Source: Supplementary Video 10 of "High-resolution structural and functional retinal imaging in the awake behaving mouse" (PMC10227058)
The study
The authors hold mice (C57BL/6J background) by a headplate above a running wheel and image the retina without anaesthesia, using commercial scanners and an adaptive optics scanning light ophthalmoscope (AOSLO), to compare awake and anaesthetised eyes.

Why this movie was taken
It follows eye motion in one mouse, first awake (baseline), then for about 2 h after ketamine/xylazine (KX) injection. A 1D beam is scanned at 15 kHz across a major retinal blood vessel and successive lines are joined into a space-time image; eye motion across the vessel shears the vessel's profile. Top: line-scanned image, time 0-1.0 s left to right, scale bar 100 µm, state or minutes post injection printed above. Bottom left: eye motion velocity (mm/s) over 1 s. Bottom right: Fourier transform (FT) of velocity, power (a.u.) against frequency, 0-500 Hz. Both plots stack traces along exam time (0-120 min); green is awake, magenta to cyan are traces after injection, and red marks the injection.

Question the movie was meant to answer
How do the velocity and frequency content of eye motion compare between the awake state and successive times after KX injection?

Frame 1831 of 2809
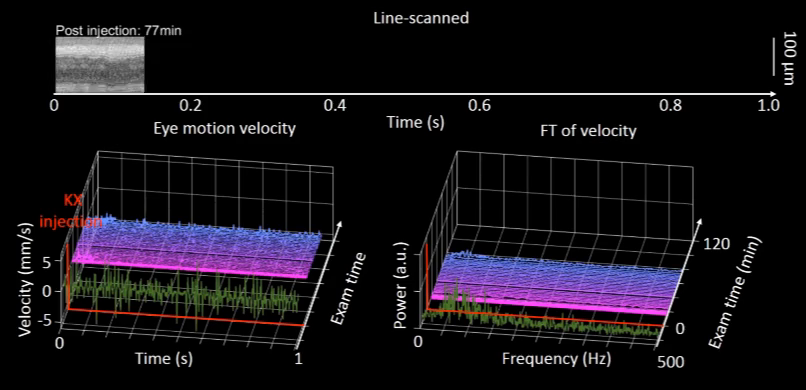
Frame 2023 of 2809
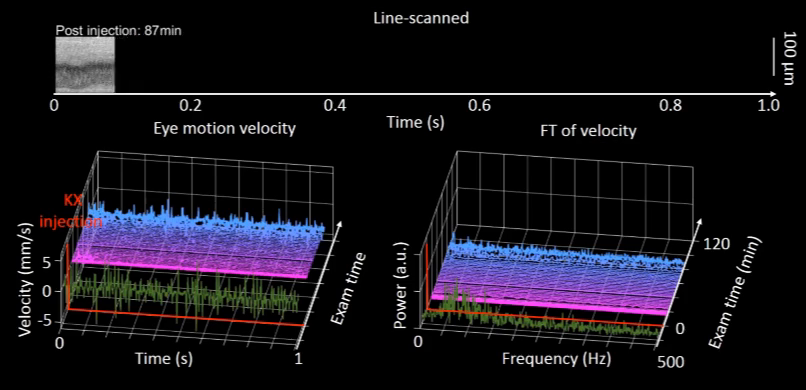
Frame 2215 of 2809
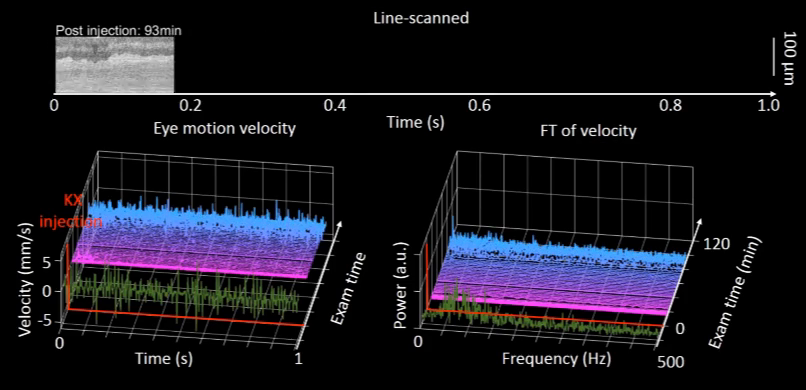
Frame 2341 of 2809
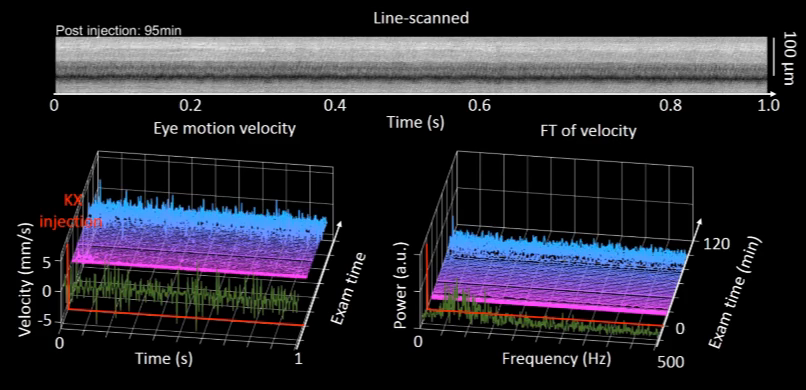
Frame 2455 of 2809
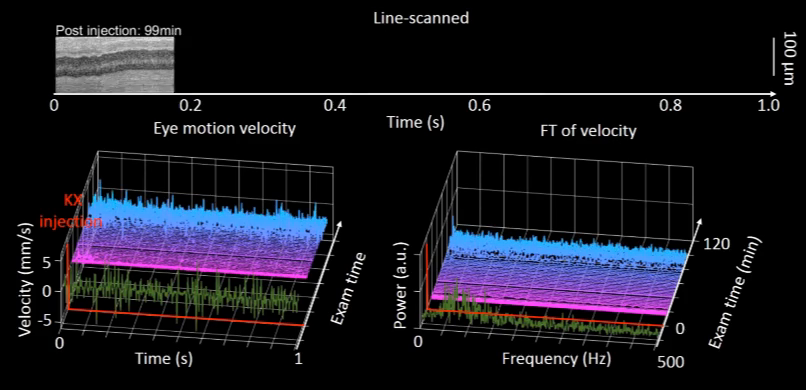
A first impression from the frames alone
The fast eye tremor returns slower than the awake tremor: ripples about 30 ms apart instead of the 50-130 Hz awake shake. Seen: at 91 min (frame 2204) both vessel edges are scalloped together roughly every 30 ms. At 99 and 106 min the spectrum gains low humps below about 100 Hz. At 106 min motion near 25-50 Hz reaches awake strength, while the 50-130 Hz band reaches only about 40% of awake amplitude. The recovered motion is therefore not a uniformly scaled-down awake tremor; its frequency balance has shifted downward. Established: human ocular microtremor slows under anaesthesia and has been linked to eye-muscle innervation (PMC10471653). Inference: as the drug wears off, extraocular motor units may fire again but at lower rates, so tremor frequency could act as a graded readout of brainstem arousal in the mouse, beyond simple presence or absence. Head or body tremor or shivering could produce the same band.

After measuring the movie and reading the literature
Eye tremor returns slower after ketamine/xylazine anaesthesia
As ketamine/xylazine wears off, one mouse's fine eye tremor comes back smaller and weighted to lower frequencies than when awake, which the source paper already states and which matches the slower eye tremor long known in anaesthetised people.

The awake mouse eye trembles with a broad band of fine motion. Ketamine/xylazine abolishes it, and it begins to return about 80 min after injection. The first reader proposed that it returns slower, not merely smaller, and might give a graded readout of arousal.

What could not be tested comes first. There is one mouse, one displayed second per recording, and no head-motion or muscle record, so the cause stays open. The graded-readout idea came out unsupported: the frequency balance shows no significant trend from 85 to 109 min and leans downward.

The shift itself is real in this mouse. At 91, 99 and 106 min, motion at 50-130 Hz is 35-40% of awake, while motion at 25-50 Hz is 77-81%. The ratio of the two bands is below the awake value in 14 of 14 recovery recordings, and clear of the awake bootstrap range in 8 of 14. Shrinking the awake trace and adding real anaesthesia noise does not reproduce it. The strictest test keeps only motion shared by the two parts of the strip. It works in 8 of 14 recovery recordings, with ratios of 0.59-0.88, against 1.16-1.48 in 10 of 10 awake recordings, nine of them from Video 9. Four recordings (91, 99, 100, 106 min) pass both tests.

Several measurements go the other way. Six recordings overlap awake in the bootstrap. Six, mostly before 96 min, lack shared motion, so slowing there is not established. A wider 20-200 Hz centroid is above awake in 6 of 14, or 2 of 14 once a probable video-compression line is left out. The ripple is not a 30 ms rhythm: median spacing is 17 ms awake and 20-25 ms at 91-109 min.

The best reading is a partly recovered ocular tremor under shallow anaesthesia (inference, about 55%), because human tremor slows in the same way and was 60 Hz at emergence against 68 Hz awake in one trial. The main rival, about 35%, is emergence movement adding slow motion to a weak residual tremor; the authors saw facial twitching and whisking at 80 min. Shared motion cannot separate head from eye.

The source paper already reports this. The Fig. 8 caption says "not only lower velocity but also lower frequency bandwidth", and Fig. 8c plots it. The link to brainstem arousal and anaesthetic depth is established in human work. What I add is band numbers, a null test and an awake control range: a check of a reported result, not a new finding.

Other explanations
1. Head, face or body movement at emergence adding slow power over a weak residual tremor (about 35%). For: facial twitching and whisking reported at 80 min; large 2-25 Hz swings. Against: nothing decisive. The 50-130 Hz band is reduced too, but a mixture allows that. Whole-strip shared motion does not separate head from eye. Cold shivering is less likely, since the Methods state that anaesthetised mice were held at 37 °C.
2. Tracking noise or video compression (about 5% for the later recordings; open for the 6 of 14 without shared motion). Against: scaled-awake null, shared motion in 8 of 14. For: the 178 Hz codec-like line and poor half-strip agreement at 85, 87, 93, 94 and 95 min.
3. Different scan position or vessel angle (about 5%). Fig. S5 shows that motion along the vessel cannot be recovered, so another vessel angle samples another direction. It readily changes amplitude; changing the ratio needs direction-dependent spectra. Untested.

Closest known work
PMC10227058 (source, opened): same mouse, same data, same conclusion. Left as new: only the band numbers and controls.
PMC10471653 (review of human ocular microtremor, opened): slowing under propofol and sevoflurane (80.6 to 43.8 Hz; 85 to 48 Hz; and 68 awake, 40 unconscious, 25-35 maintenance, 60 emergence in a trial of 214 patients), and tremor frequency as a brainstem or anaesthesia measure. Differs: humans, other drugs, probe on eye or eyelid. Its primary studies (Bojanic 2001, Kevin 2002, Heaney 2004) were not opened.
PMC6750810 (human tremor by AOSLO, search abstract only, not opened): similar imaging; the abstract shown mentions no anaesthesia.

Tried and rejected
Uniformly scaled awake tremor plus real noise: rejected. Tracking noise: rejected for the 8 of 14 recordings with shared motion, not for the other 6. Steady 30 ms rhythm: not supported. Graded rise in frequency with time: not supported. 20-200 Hz centroid as a measure: set aside because of high-frequency noise and the 178 Hz line; it goes against slowing in 6 of 14. Narrow-lag tracking saturated at 98 and 108 min and was redone. Half-strip tracking without drift removal failed on the awake positive control and was redone with drift removed, which passes it (0.84, 0.88).

